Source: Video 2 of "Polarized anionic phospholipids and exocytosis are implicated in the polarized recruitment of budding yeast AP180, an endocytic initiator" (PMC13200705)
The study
The authors tag proteins at their own genomic loci in budding yeast and use live-cell microscopy, drugs and point mutants to ask how secretion and clathrin-mediated endocytosis are related in growing cells. A mother cell grows a daughter cell (bud) on its surface.

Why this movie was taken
It is part of the basic description of Snc2, a v-SNARE of secretory vesicles that is retrieved from the plasma membrane by endocytosis. Live snc1∆ cells, with no drug treatment mentioned, express GFP-Snc2 (green) and Sla1-mScarlet (magenta, reporting the endocytic machinery), both from their endogenous promoters and loci. Single two-colour panel from a Nikon NSPARC confocal microscope; white dashed lines appear to outline cells. The caption says moving arrowheads were added to mark selected Snc2-positive compartments. Frames are about 0.6 s apart; the printed clock runs from 0 to 167 s. Scale bar 2 µm.

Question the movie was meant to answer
Where are Snc2 and Sla1 in mother and daughter cells, how does each signal behave over time, and what, if any, relationship is there between them?

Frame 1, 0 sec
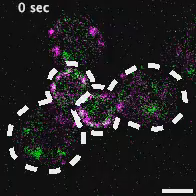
Budding yeast grows by sending secretory vesicles along actin cables into the bud, where the v-SNARE Snc2 pairs with plasma-membrane t-SNAREs to drive fusion. Snc2 left in the membrane is then retrieved by clathrin-mediated endocytosis and, from other work, returned through endosomal/trans-Golgi compartments for reuse. Sla1 is a coat adaptor that links cargo to actin assembly and typically stays at a site for about 25 s (PMC11451990). Deleting the paralogue SNC1 leaves Snc2 as the cell's only Snc v-SNARE. The movie asks where, and in what order, delivery and retrieval occur.

Two mother-bud pairs are outlined, and both look polarized. Their buds carry Sla1 patches crowded along the cortex, and Snc2 lies along parts of the same rim, overlapping Sla1 in places, as expected if cargo is inserted and retrieved in the same region. The mothers have few cortical Sla1 patches and little Snc2 at their surface. Their Snc2 is concentrated in internal compartments, several in one mother and one prominent in the other, probably trans-Golgi or endosomal. The cell without an outline has Sla1 patches spread around its cortex and one Snc2 compartment, so it may be less polarized. Its isolated Sla1 patches also carry faint Snc2-channel signal, so overlap in the crowded buds could mean shared sites, crowding or signal crossover.

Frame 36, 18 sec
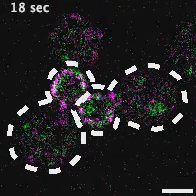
Endocytic sites are turning over one by one while the polarized pattern holds. In the cell without an outline, the Sla1 patches seen at the start are lost at different times: one on the side nearest the buds is gone by about 9 s, while another brightens near 12 s and has faded by 15 s, as a new patch appears at the far end. This fits coats that assemble, internalize and disassemble independently. In both buds, individual patches also change, yet Sla1 stays crowded around the rim, so new sites probably replace finished ones. A patch also appears near the left pair's bud neck.

Snc2 persists along parts of the bud cortex with no obvious burst as Sla1 patches vanish, consistent with delivery continually replacing what is retrieved. Internal Snc2 compartments are mobile: the left mother's brightest one disperses or leaves focus, the right mother's dims and then brightens, and one stands out inside the right bud by 18 s. These show little Sla1, supporting an endosomal/trans-Golgi identity.

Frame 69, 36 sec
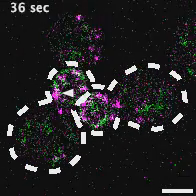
Endocytosis keeps running on the cortex where Snc2 is present, and a Snc2 pool gathers beside one busy site. On the left bud's flank away from the right bud, Snc2 and Sla1 both rise to a peak at about 20-25 s; Sla1 then draws into a strong focus toward the neck side, while Snc2 remains a fraction of a micrometre nearer the tip. The authors' arrowhead, from about 34 s, points to this Snc2. This could be a recycling compartment meeting an endocytic site, but chance proximity in a crowded bud remains possible. Snc2 still lines other parts of the rim.

In the right bud, the internal Snc2 compartment disperses or leaves focus by about 24 s, and Snc2 then strengthens along the cortex away from the left bud from about 30 s. That is compatible with delivery there, although no transfer is resolved. Sla1 persists near both necks, through long-lived or successive patches. The right mother's compact Snc2 compartment spreads into an elongated cluster by 36 s, with little overlapping Sla1, as expected of dynamic endosomal/trans-Golgi membranes.

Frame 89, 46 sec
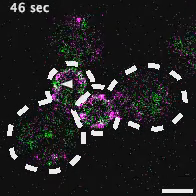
A Snc2 compartment now builds up at the left bud's flank and separates from the neighbouring endocytic site. The marked Snc2, diffuse at 36 s, becomes a distinct focus by about 41-42 s, is strongest near 45-46 s, and ends about 0.3-0.4 µm closer to the tip. The Sla1 focus nearer the neck dims only slightly and edges neckward, so the two part without the coat disappearing. Retrieved Snc2 moving off in an endosome would give this pattern, but so would a compartment arriving from another plane or a cluster of secretory vesicles; transfer from this Sla1 site is not resolved.

In the right bud, Sla1 brightens by 41-42 s on the cortex where Snc2 had strengthened, and Snc2 there is weaker by 46 s. This is compatible with retrieval following delivery. One Sla1 focus at its neck fades as another strengthens across the neck, favouring successive patches over one long-lived patch.

The right mother's Snc2 cluster condenses by 42 s and divides into two foci from 45 s, without matching Sla1. In the left mother, a Sla1 patch assembles on the cortex away from its neck from about 36 s without gathering Snc2, so mothers also endocytose, though at few sites.

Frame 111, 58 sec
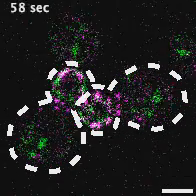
The left bud's marked Snc2 compartment lies between two endocytic zones as the one toward the tip strengthens. The Snc2 focus stays distinct until about 48 s, then dims and spreads by 52-54 s, but Snc2 remains at that flank to about 56 s. Sla1 on the adjoining outer tip shoulder brightens from about 47 s, and Snc2 rises there too. The compartment may be passing from one site toward the next, or shedding carriers that return Snc2 to the surface; loss from the focal plane could also explain its dimming. By 58 s Sla1 forms a strong band over the tip, while Snc2 lines the flanks and overlaps Sla1 only in part.

In the left mother, a Snc2 compartment near the cortex facing the right bud is visible at 48-50 s, then lost; scattered internal signals give way to one compact compartment by 58 s, perhaps through merging or refocusing. The cortical Sla1 patch present there since about 36 s peaks near 52 s and is nearly gone by 58 s. Its lifetime of just over 20 s is close to the 25-28 s averages reported for Sla1 (PMC11451990), and no Snc2 focus is left behind. Sla1 persists around both necks and the right bud's rim.

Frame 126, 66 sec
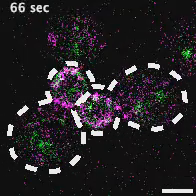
Snc2 gathers on the left bud's outer flank behind a band of endocytic sites that shifts toward the tip. On the flank away from the right bud, Snc2 forms a focus at 58-59 s and broadens toward the tip by 62 s, while Sla1 on that shoulder moves onto the tip; by 66 s the two meet mainly at their edges. Local delivery behind the shifting coats would produce this pattern, as would a compartment moving along the cortex, perhaps the one marked earlier. Neither fusion nor uptake is resolved.

The row of Sla1 patches at the right bud's neck thins to mainly one by 64 s, and another stands out on the mother side by 66 s, again favouring turnover of separate sites. The unoutlined cell gains a cortical Sla1 patch that grows from about 57 s.

Both mothers retain internal Snc2 compartments. The left mother's loosens by 66 s as a small Snc2 focus begins to appear near its neck, while the right mother's Snc2 becomes clearer nearer the neck. The sudden Sla1 rise at 66 s is not recruitment: it arrives within one frame in every cell and in the background.

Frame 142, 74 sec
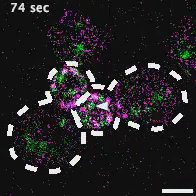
Snc2 now gathers into compartments inside both buds, close to the cortex where endocytosis is active. In the left bud, Snc2 on the flank away from the right bud persists as a distinct focus from about 68 s as Sla1 clears from that shoulder but stays over the tip. A second Snc2 focus appears deeper, toward the neck, by 70-72 s and weakens by 74 s. Retrieved Snc2 collecting in endosomes would give this pattern, but so would clustered secretory vesicles or compartments entering focus.

In the right bud, the arrowhead marks an internal Snc2 focus ringed by Sla1 patches with little Sla1 of its own. Snc2 was present nearby throughout, so this is probably reorganization rather than a new arrival.

The unoutlined cell's cortical Sla1 patch brightens to about 68 s, then dims but persists, and its Snc2 compartment remains prominent. The left mother's main compartment broadens into neighbouring clusters, while the small Snc2 focus near its neck strengthens steadily. It may be bud-bound membrane, although it does not visibly cross.

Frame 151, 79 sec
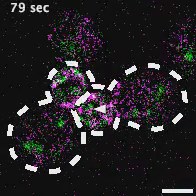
Snc2 compartments persist for seconds inside both cells of each pair, while endocytic sites turn over around them. In the right bud, the marked internal Snc2 focus stays recognisable but becomes looser, and Sla1 remains mostly around it. Continued separation from the coats fits an uncoated endosome or trans-Golgi compartment better than an endocytic site, though a vesicle cluster is still possible. At this bud's neck, the mother-side Sla1 patch seen at 74 s is lost by about 76 s, while another persists at the opposite neck corner from about 75 s.

In the left bud, the flank Snc2 stays near the cortex and by 79 s lies along an arc partly shared with Sla1; the deeper Snc2 focus comes and goes. Sla1 stays banded at the neck, possibly through overlapping successive sites.

The left mother's small Snc2 compartment near the neck becomes more distinct by 77-79 s without crossing, which weakens the idea that it was already bud-bound. Its deeper clusters spread, resolve into separate foci near 77 s, then draw close again, suggesting dynamic membranes or movement through focus.

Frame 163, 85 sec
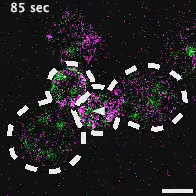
Endocytic coats are clearing from the left bud's outer flank and tip while Snc2 remains there. Sla1 over the tip thins and its bright patch on the flank away from the right bud is lost, yet Snc2 on that flank stands out with little Sla1 by 85 s. Snc2 therefore outlasts the coats, which fits a retrieved endosomal pool or continued secretory delivery; this section cannot separate them. Sla1 lingers on the opposite flank, and its neck band breaks into smaller patches by 85 s.

In the left mother, Snc2 membrane moves from the deep cluster toward the bud neck. The cluster stretches into a curved stream at about 81 s, which gathers into a focus near the persistent neck-side compartment by 82.5-83 s as the deep signal disperses. That is about 2 µm in roughly 3 s. Because the intermediate positions are visible, directed transport, perhaps along actin cables, is more likely than unrelated foci entering the plane. None visibly enters the bud.

The right bud's marked Snc2 compartment persists, again bordered by Sla1. The unoutlined cell gains Sla1 along one side, broadly rather than as one patch.

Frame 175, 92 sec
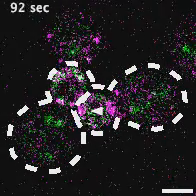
Endocytosis re-engages Snc2-bearing cortex at the left bud's tip, while the right bud's marked Snc2 compartment persists between Sla1-rich cortical zones. In the left bud, Sla1 returns over the tip and by 92 s overlaps Snc2 on both tip shoulders. Snc2 had outlasted the earlier coats on the outer shoulder, so this fits new sites forming where cargo remains or is still being delivered, although this section cannot resolve uptake.

In the right bud, the marked Snc2 compartment edges toward the bud tip and dims briefly near 92 s without being lost. Sla1 meanwhile condenses into strong foci at the neck side and on the opposite, tip cortex, leaving the compartment just inside the latter. An uncoated endosomal or trans-Golgi compartment near an active site would look like this; transfer between them is not resolved.

The left mother's two Snc2 compartments near the neck stay strong and draw together without crossing, suggesting tethering or clustering. The unoutlined cell's broad Sla1 signal resolves by 86-87 s into a cortical patch that persists, and the patch opposite has lasted since about 57 s, longer than one typical Sla1 coat, so it may be successive sites.

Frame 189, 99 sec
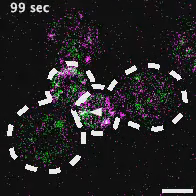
The right bud's marked Snc2 compartment moves up to a persistent endocytic site at the bud tip. A strong Sla1 focus occupies the cortex opposite the neck, brightest at 92-93 s and only about a fifth weaker by 99 s. The Snc2 compartment, just inside it, compacts by 94-96 s and lies about 0.2 µm nearer that cortex than at 92 s, meeting the coat's inner side by 99 s. The coat was already there when Snc2 arrived, so an existing compartment approaching the site fits better than a new endosome formed from it. In other work, Snc1 lies in Tlg2-bearing compartments that receive endocytic vesicles (PMC10361720). Outward movement to recycle Snc2 remains possible.

At this bud's neck, Sla1 thins along the cortex and a patch at one corner partly overlaps Snc2 by 99 s.

In the left bud, Sla1 concentrates over the tip while its neck patches fade, and Snc2 becomes clearer inside and along the outer flank. The left mother's compartment nearest the neck persists as its partner comes and goes, still without crossing. The unoutlined cell loses one Sla1 patch and gains another near the left bud, while its longer-lived patch remains, continuing independent site turnover.

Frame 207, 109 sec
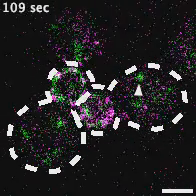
The right bud's Snc2 compartment stays at the tip endocytic site as the coat finally eases. Sla1 overlaps the marked Snc2 most at 102-104 s, then weakens; by 107 s Snc2 again stands out, and by 109 s it lies along the tip cortex. Contact lasting several seconds would allow newly retrieved cargo to join the compartment, but Snc2 does not clearly gain as Sla1 is lost, and neither uptake nor recycling is resolved. At this bud's neck, Sla1 regroups into strong foci, then a broader cluster, while the mother-side patch fades after 107 s.

In the left bud, Sla1 clears from much of the tip, leaving a Snc2-lined rim with Sla1 mainly at the outer shoulder and, by 109 s, a neck corner.

The newly marked Snc2 compartment in the right mother, faint at 99 s, becomes compact by 106-109 s without matching Sla1. It lies near the cortex, but is probably endosomal/trans-Golgi membrane gathering or entering focus. The left mother's near-neck compartment still does not cross. The unoutlined cell's long-lived Sla1 patch is lost by about 104 s.

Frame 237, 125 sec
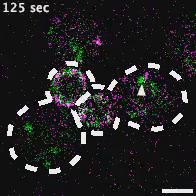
A long-lived Snc2 compartment in the right mother gains a neighbouring endocytic site. The marked compartment stays compact near the cortex and brightens gradually through the interval. A Sla1 focus appears from about 121 s on the cortex roughly 0.5 µm from the compartment's centre and is strong by 125 s, with little overlap. Because Snc2 was there first, this site cannot be the compartment's original source. It could be adding cargo to an existing endosome, or the two could be adjacent by chance; no transfer is resolved.

Snc2 builds up along the left bud's tip cortex while Sla1 there stays low, and Sla1 rebuilds patchily around the rest of the rim, including the neck side, by 125 s. Delivery outpacing retrieval at the tip would produce this. In the right bud, Sla1 stays strong toward the neck until about 122 s, then falls to scattered signal as Snc2 persists, so coats again clear without equivalent Snc2 loss.

The left mother's near-neck compartment weakens from about 112 s, briefly recovers near 119 s and is lost by about 122 s without visibly entering the bud, consistent with dispersal or loss of focus. In the unoutlined cell, a cortical Sla1 patch persists from about 110 s and strengthens.

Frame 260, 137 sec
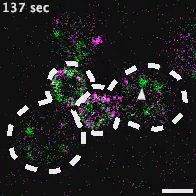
The endocytic site beside the right mother's Snc2 compartment appears to internalize toward it. The Sla1 focus peaks near 129 s, then shifts about 0.2 µm inward as it fades, and is lost by about 135-136 s; a neighbouring Sla1 patch in this mother stays still, so cell movement does not explain the shift. The compartment stretches briefly toward the site, then retreats deeper in the same direction, ending about 0.4 µm away without gaining Snc2. Endocytic vesicles moving toward Tlg2 compartments are known in yeast (PMC10361720), but arrival and cargo transfer are not resolved here. Two further Snc2 foci become clearer in this mother by 135-137 s, and the second Sla1 patch, near the neck, grows from about 129 s.

In the right bud, scattered Sla1 gives way from about 133 s to a row of strong foci along one flank to the neck, with much of the Snc2 deeper. In the left bud, Snc2 along the tip reaches its strongest level near 135 s with little Sla1, while Sla1 concentrates at the outer tip shoulder and thins near the neck and inner flank.

The left mother keeps one compact Snc2 compartment as others disperse. The unoutlined cell's Sla1 patch persists and broadens, perhaps as neighbouring sites overlap.

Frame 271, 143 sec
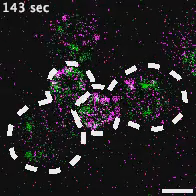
An endocytic site in the right mother matures as Snc2 begins to gather beneath it. The Sla1 patch near the neck, present since about 129 s, is near its strongest and starts to shift inward from about 142 s. A faint Snc2 signal, absent from this place earlier, grows just inside it from about 139 s and partly overlaps it by 143 s. Cargo leaving with a coat, or a small endosome coming to meet it, would look like this. The unoutlined cell's patch, at least 30 s old, dims after about 139 s, so it is a slow site or successive sites.

The right mother's marked Snc2 compartment stays bright but links with its neighbour from about 139 s and becomes elongated by 143 s, without matching Sla1. Endosomal/trans-Golgi membranes may be clustering or merging. The left mother now holds two persistent Snc2 foci, the second distinct from about 138 s.

In the right bud, Sla1 stays along the flank and gains foci on the opposite cortex, while Snc2 gathers inside the tip. In the left bud, Sla1 extends along the Snc2-lined tip. The general rise in signal from 139 s is discounted, since it is abrupt and includes background.

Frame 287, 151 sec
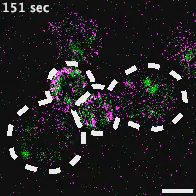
The endocytic site near the right mother's neck moves inward and meets a growing Snc2 signal. Its Sla1 focus peaks near 145 s, shifts about 0.2 µm into the cell between 143 and 151 s, and weakens but is still present. Snc2 just inside it remains above its earlier background and overlaps it from about 148 s. Internalized Snc2 joining, or forming, a small endosome would produce this, although a compartment already moving there would look similar. The larger Snc2 compartment links into one elongated body near 148 s, then shows two adjoining lobes by 149-151 s, favouring clustered or tethered endosomal/trans-Golgi membranes over complete fusion.

In the right bud, Sla1 clears from the flank facing the left bud by about 148 s but stays strong at the opposite neck corner, so neighbouring sites turn over on separate schedules. In the left bud, Sla1 rebuilds along the outer flank by 151 s, with Snc2 partly overlapping or just inside it, while Snc2 over the tip declines and persists on the other tip shoulder.

The left mother keeps its lower Snc2 compartment as the other disperses or leaves focus. The unoutlined cell's cortical Sla1 patch brightens again near 146 s, then is lost by about 150 s.

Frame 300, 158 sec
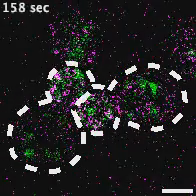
The right mother's neck-side endocytic coat disappears and leaves a Snc2 focus beside it. The Sla1 patch keeps moving inward and fades to a trace by about 158 s, nearly 30 s after it appeared, close to the 28 s average reported for Sla1 in mothers (PMC11451990). Snc2 strengthens next to it from about 153 s and is still rising at 158 s. The order suggests internalized cargo entering an endosome, but a nearby compartment enlarging on its own is not excluded. The larger Snc2 lobes rejoin into one irregular body, supporting reversible clustering.

In the left bud, Snc2 and Sla1 both decline over the tip from about 152-154 s, so the long-standing tip Snc2 pool is now being spent, dispersed or lost from focus. Snc2 persists on the shoulder nearer the right bud, with a focus at 154 s and again at 158 s. Sla1 remains along the outer flank, where it resolves into separate foci by 158 s.

In the right bud, the strong Sla1 focus at the neck corner peaks near 152 s and disperses by about 156 s, as Snc2 gathers deeper inside and persists. They are well separated, so retrieval from that site is only one possibility. The left mother's lower Snc2 compartment persists.

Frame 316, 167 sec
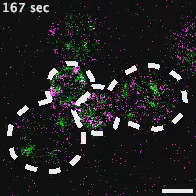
Snc2 left near the right mother's vanished endocytic coat forms a lasting compartment. The small Snc2 focus there stays bright from about 160 s with no matching Sla1, as expected if retrieved Snc2 had entered an endosome, although its source was not tracked. The larger Snc2 body nearby elongates, separates into foci and rejoins before dimming, again favouring reversible clustering.

In the left bud, Snc2 stays along the tip shoulder nearer the right bud beside Sla1 already present there; this Sla1 brightens into a compact focus in the last second, too briefly to call a new site. Sla1 on the outer flank gathers toward the neck and persists.

In the right bud, the internal Snc2 focus loosens and reforms at 162-164 s, then spreads as Sla1 strengthens along the outer cortex and neck side by 165-167 s. The left mother's lower compartment persists, and a Snc2 focus appears near its neck by 167 s, too late to follow.

Across the movie, Snc2 and Sla1 share the bud cortex without a consistent order, while mother Snc2 is largely internal and one mother coat was followed by local Snc2 gain. This fits polarized delivery coupled to local retrieval, without proving it.

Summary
Growing yeast send secretory vesicles into the bud, and endocytosis there retrieves v-SNAREs such as Snc2 for reuse. Here both outlined pairs stayed polarized from 0 to 167 s. Their buds carried most Sla1 patches and cortical Snc2, whereas mothers held Snc2 mainly in internal compartments, probably endosomal or trans-Golgi, with few Sla1 patches.

Sla1 sites formed and disappeared individually; two in mothers lasted about 22 s (36-58 s) and nearly 30 s (129-158 s), near published averages of 25-28 s (PMC11451990). In the left bud, Sla1 banded the tip at 58 s, thinned by 85 s and returned by 92 s; Snc2 then built up at the tip from 109 to 135 s with little Sla1, and declined by 159 s.

Snc2 compartments moved along or toward the cortex. One shifted along the left bud's flank (41-46 s), one moved up to a tip Sla1 site in the right bud (92-104 s), and one in the right mother lay beside a Sla1 site that moved inward as it faded (129-136 s). In that mother a second coat moved inward as Snc2 accumulated beside it (139-162 s). Vesicle fusion and recycling were not resolved.

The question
The movie answers partly. Location is clear: both proteins concentrate in buds, sharing the cortex, while mother Snc2 is mostly internal (0, 58, 137 s). Behaviour is fairly clear: Sla1 forms transient cortical patches, whereas Snc2 forms a more sustained cortical pool plus mobile compartments.

Their relationship is suggestive. On bud cortices the two signals rise and fall together with no consistent lead (correlation about 0.5-0.7), but isolated Sla1 patches elsewhere carry about a quarter of their brightness in the Snc2 channel, and removing that fraction abolishes the correlation. Bud overlap therefore cannot show co-recruitment or order. The better evidence is Snc2 compartments meeting coats, and Snc2 gain at one fading mother site; another mother site (36-58 s) left no Snc2. This fits local retrieval into nearby compartments, but one plane leaves transfer and causation unproven. Abrupt signal steps at 66 and 139 s are display changes, not recruitment.

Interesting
1. Near the right mother's neck, a Sla1 patch moved about 0.4 µm inward from 142 to 157 s. Snc2, absent there before, appeared inside it from about 139 s and outlasted it. It may be retrieved cargo entering an endosome. The order is fairly sure; transfer is a guess from one example. Test with a Tlg2 or Sec7 marker, volumetric imaging, photoconverted surface Snc2, and a Snc2 internalization mutant.

2. A Snc2 compartment stayed near the left mother's neck from about 66 to 121 s without visibly crossing, and a Snc2 stream travelled about 2 µm toward it at 80-83 s. It may be a tethered endosome or trans-Golgi element supplying the bud. Residence and movement are fairly sure; function is a guess. Test with Sec7 and endosomal markers, and acute actin or Myo2 disruption.

3. Sla1 patches recurred near both bud necks, alongside those over the bud cortex, with separate turnover. Endocytosis there might limit Snc2 escape into the mother's membrane. Recurrence is fairly sure; a barrier role is speculative. Test with a septin marker, photoactivated Snc2 in the bud membrane, and septin or Snc2-internalization mutants.

